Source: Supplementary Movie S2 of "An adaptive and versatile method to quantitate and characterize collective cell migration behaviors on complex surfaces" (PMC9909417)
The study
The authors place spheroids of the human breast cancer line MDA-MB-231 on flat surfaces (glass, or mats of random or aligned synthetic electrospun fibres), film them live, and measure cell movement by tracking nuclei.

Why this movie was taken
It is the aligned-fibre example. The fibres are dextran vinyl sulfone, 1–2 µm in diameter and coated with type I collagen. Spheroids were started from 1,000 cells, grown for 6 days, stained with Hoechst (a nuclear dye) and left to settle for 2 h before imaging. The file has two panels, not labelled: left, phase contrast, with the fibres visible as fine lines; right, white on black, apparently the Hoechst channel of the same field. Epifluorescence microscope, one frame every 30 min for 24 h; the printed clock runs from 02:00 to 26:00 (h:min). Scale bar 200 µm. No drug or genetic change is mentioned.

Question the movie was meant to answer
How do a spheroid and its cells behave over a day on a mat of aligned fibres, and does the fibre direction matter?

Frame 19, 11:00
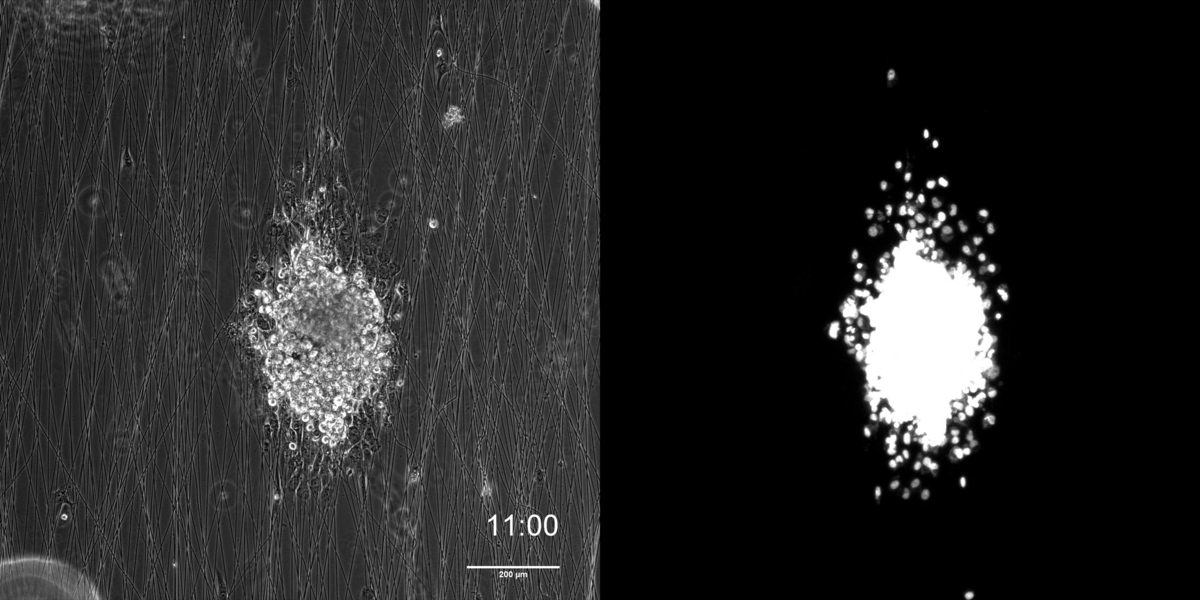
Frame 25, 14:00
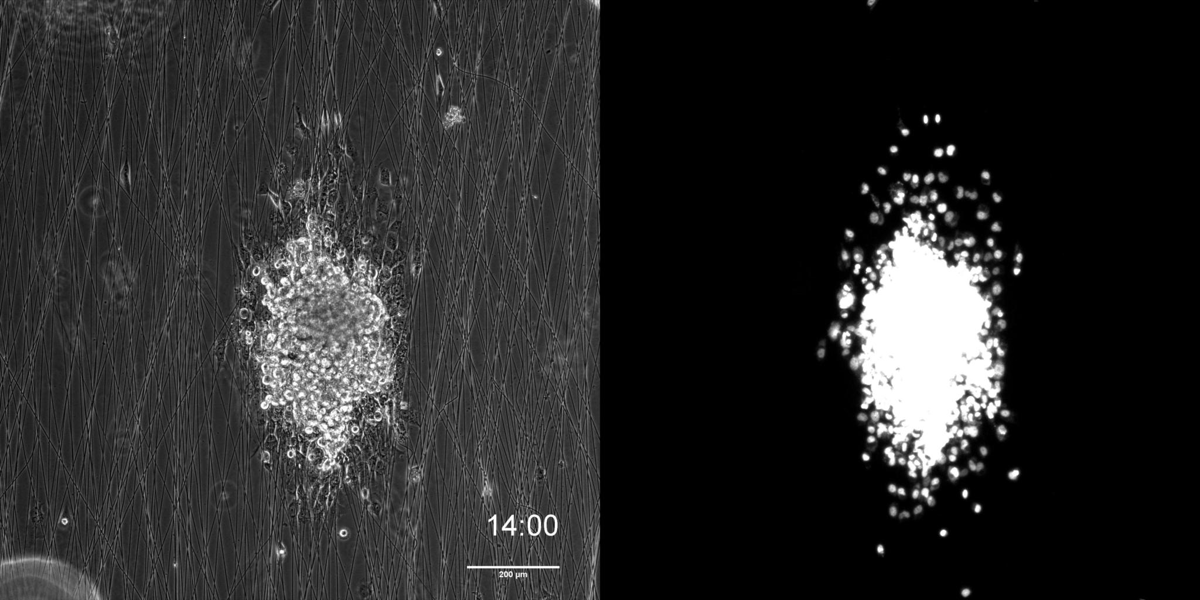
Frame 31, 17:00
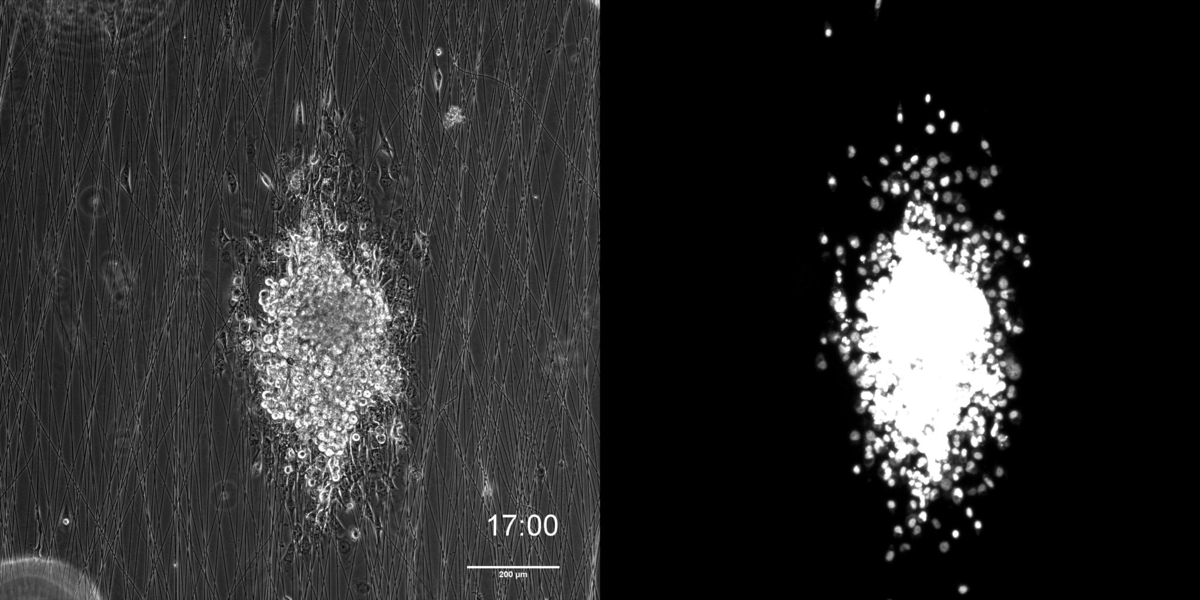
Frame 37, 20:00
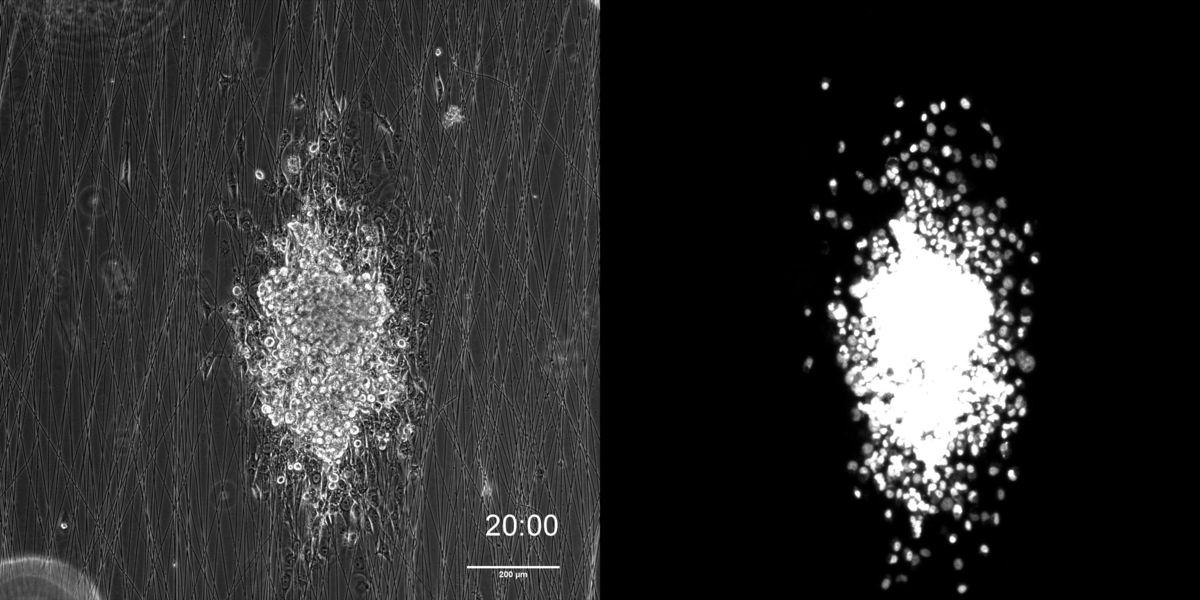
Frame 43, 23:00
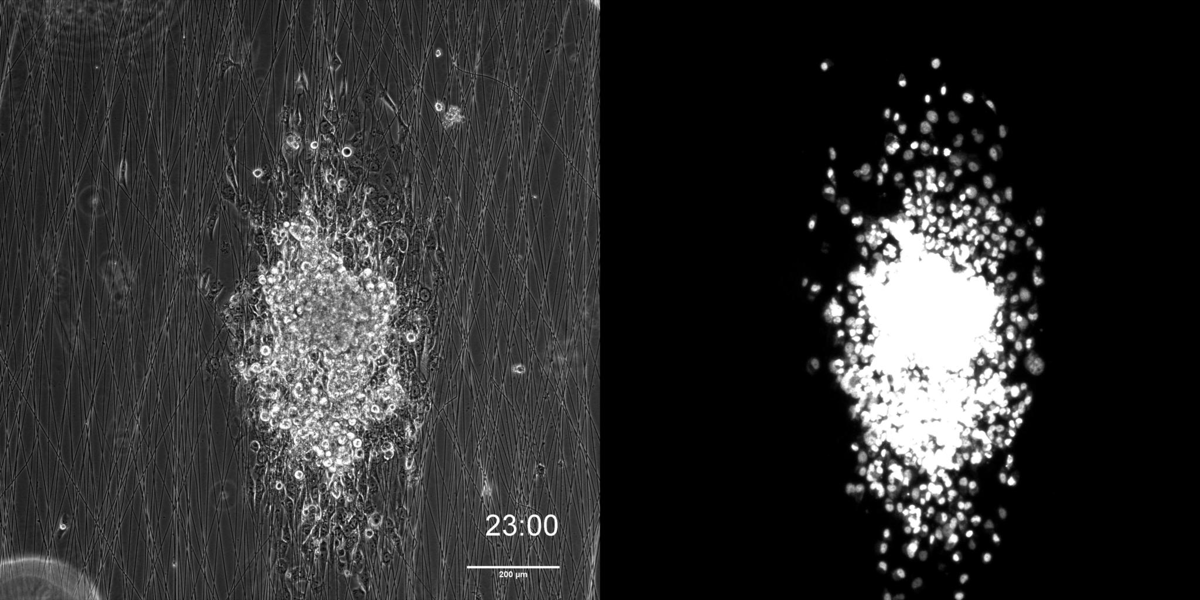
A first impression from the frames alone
The cell with the giant nucleus travels almost purely across the fibres. Seen: the dim, granular nucleus, about 40 µm wide, is clear from 17:00, and a similar dim patch can be followed back less certainly to about 11:00. Over this time it shifts slowly outward across the fibres, about 60-100 µm depending on the starting point, with little net displacement along them, while the bulk spreads mainly along the fibres. Inference: a very large cell could adhere to many fibres at once and so average out the 1-2 µm guidance cue, making cell or nuclear size a switch for contact guidance. It could also be pushed passively by neighbours leaving the core. The notes mention the nucleus and its outward movement, but not that it may escape guidance because of its size.

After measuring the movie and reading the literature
Giant nucleus moves outward, as many neighbours do
A breast cancer cell with an unusually large nucleus moves sideways across the fibres, but 9 of 14 other tracked nuclei on the same flank also moved more sideways than lengthwise, so this one cell does not show that size sets direction.

The test that the size idea needs, nuclear size against direction at matched position, could not be completed: there is one giant nucleus, and 6 of 14 comparison areas failed segmentation. What follows concerns one cell on the right flank of one spheroid.

The cell and its path are real. A dim, granular nucleus appears at the right edge at about 11:00, is partly hidden until about 15:30, and is clear to 26:00. It moves about 110 µm outward and under 20 µm net along the fibres. The fibres are near vertical and stay still while cells advance over them; the stage does not drift. Its area is about 1,440 µm2, against 266-512 µm2 for eight usable neighbours. It has two lobes and may be bilobed, binucleate or two overlapping nuclei.

Crosswise motion is not unique to it. In the last eight hours, 9 of 14 other right-flank tracks moved more across than along, including 5 of 8 with normal areas; the giant moved 50 µm out and 18 along, and 4 of 14 went further out. A linear field from 26 tracks, without the giant, predicts it within 0.7 SD across and 0.3 SD along. The method does see guidance: 41 cells toward the poles moved a median 105 µm along and 13 across. The authors' tracks in Video3, apparently the same spheroid, also show ordinary cells leaving this flank crosswise.

Some measurements go the other way. Only 1 of 14 tracks had a smaller angle to the across direction. Near its own level in f29-49, only 7 of 15 were across-dominated and none went further out. The field's scatter is wide and two of its tracks merge on one nucleus, so a moderate effect would be missed. The left flank spread much less.

The simplest account is positional: on this flank, outward means across the fibres, and cells above mid-level drift up, those below drift down. Whether they are pushed or crawl is untested. The giant's place near the extreme may be chance, persistence or size; one cell cannot say.

The paper plots an off-axis fraction on aligned fibres (Fig 3A) and mentions no giant nuclei; Figs 4 and 6 were not opened. The nearest paper, PMC6085392, describes slow, persistent giant MDA-MB-231 cells without aligned fibres. Only this one trajectory is left as new, so interest is low.

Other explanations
1) Large cell or nuclear size weakens guidance: about 8%. For: second most crosswise of 15 in f33-49, and furthest out of 16 near its level in f29-49. Against: 5 of 8 normal-sized flank nuclei are also across-dominated; one giant cell only. The needed test, size against direction, could not be done: 6 of 14 areas failed segmentation, so rho 0.08 is uninformative. 2) Slow but persistent migration of a polyploid giant cell, reported for this line: about 12% as the main reason it went furthest near its level. For: steady track. Against: displacement within 0.7 SD of the field; persistence was not compared. 3) Fibres carried the cell: under 3%; phase kymographs at three levels show fibres still while cells advance. 4) Stage drift: excluded. 5) Two overlapping nuclei: open, but the main lobe alone is much larger than neighbours.

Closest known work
Nearest: PMC6085392 (passages opened): MDA-MB-231 polyploid giant cells, 2-5% of the population, nuclei at least 2.5x normal area, slower but more persistent on collagen-coated plates. Same line and similar cell; no aligned fibres. PMC9909417 (source, opened): off-axis motion is in its angle plots; no nuclear size. PMC5394287 (passages opened): cell-cell contact restrains contact guidance in clusters of E-cadherin-rich carcinoma lines; not MDA-MB-231 spheroids. PMC5997297 (passages opened): MDA-MB-231 contact guidance depends on cell cycle; not nuclear size itself. PMC7357833 (abstract only): gap avoidance and length scale. Left as new: only the path of one giant nucleus on an aligned mat, without evidence that its size matters. No paper on giant nuclei escaping fibre guidance was found in seven searches.

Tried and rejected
Automatic segmentation tracking: too few flank tracks; replaced by template tracking with forward-backward checks. Larger template on the giant: lost it. Size-angle correlation: areas unreliable, not used. Fibre displacement and drift: rejected. Left flank: nuclei moved out only 9-31 µm in f29-49, and 6 of 9 more along than out or equal, so crosswise spreading is a right-flank statement, not one about both flanks.

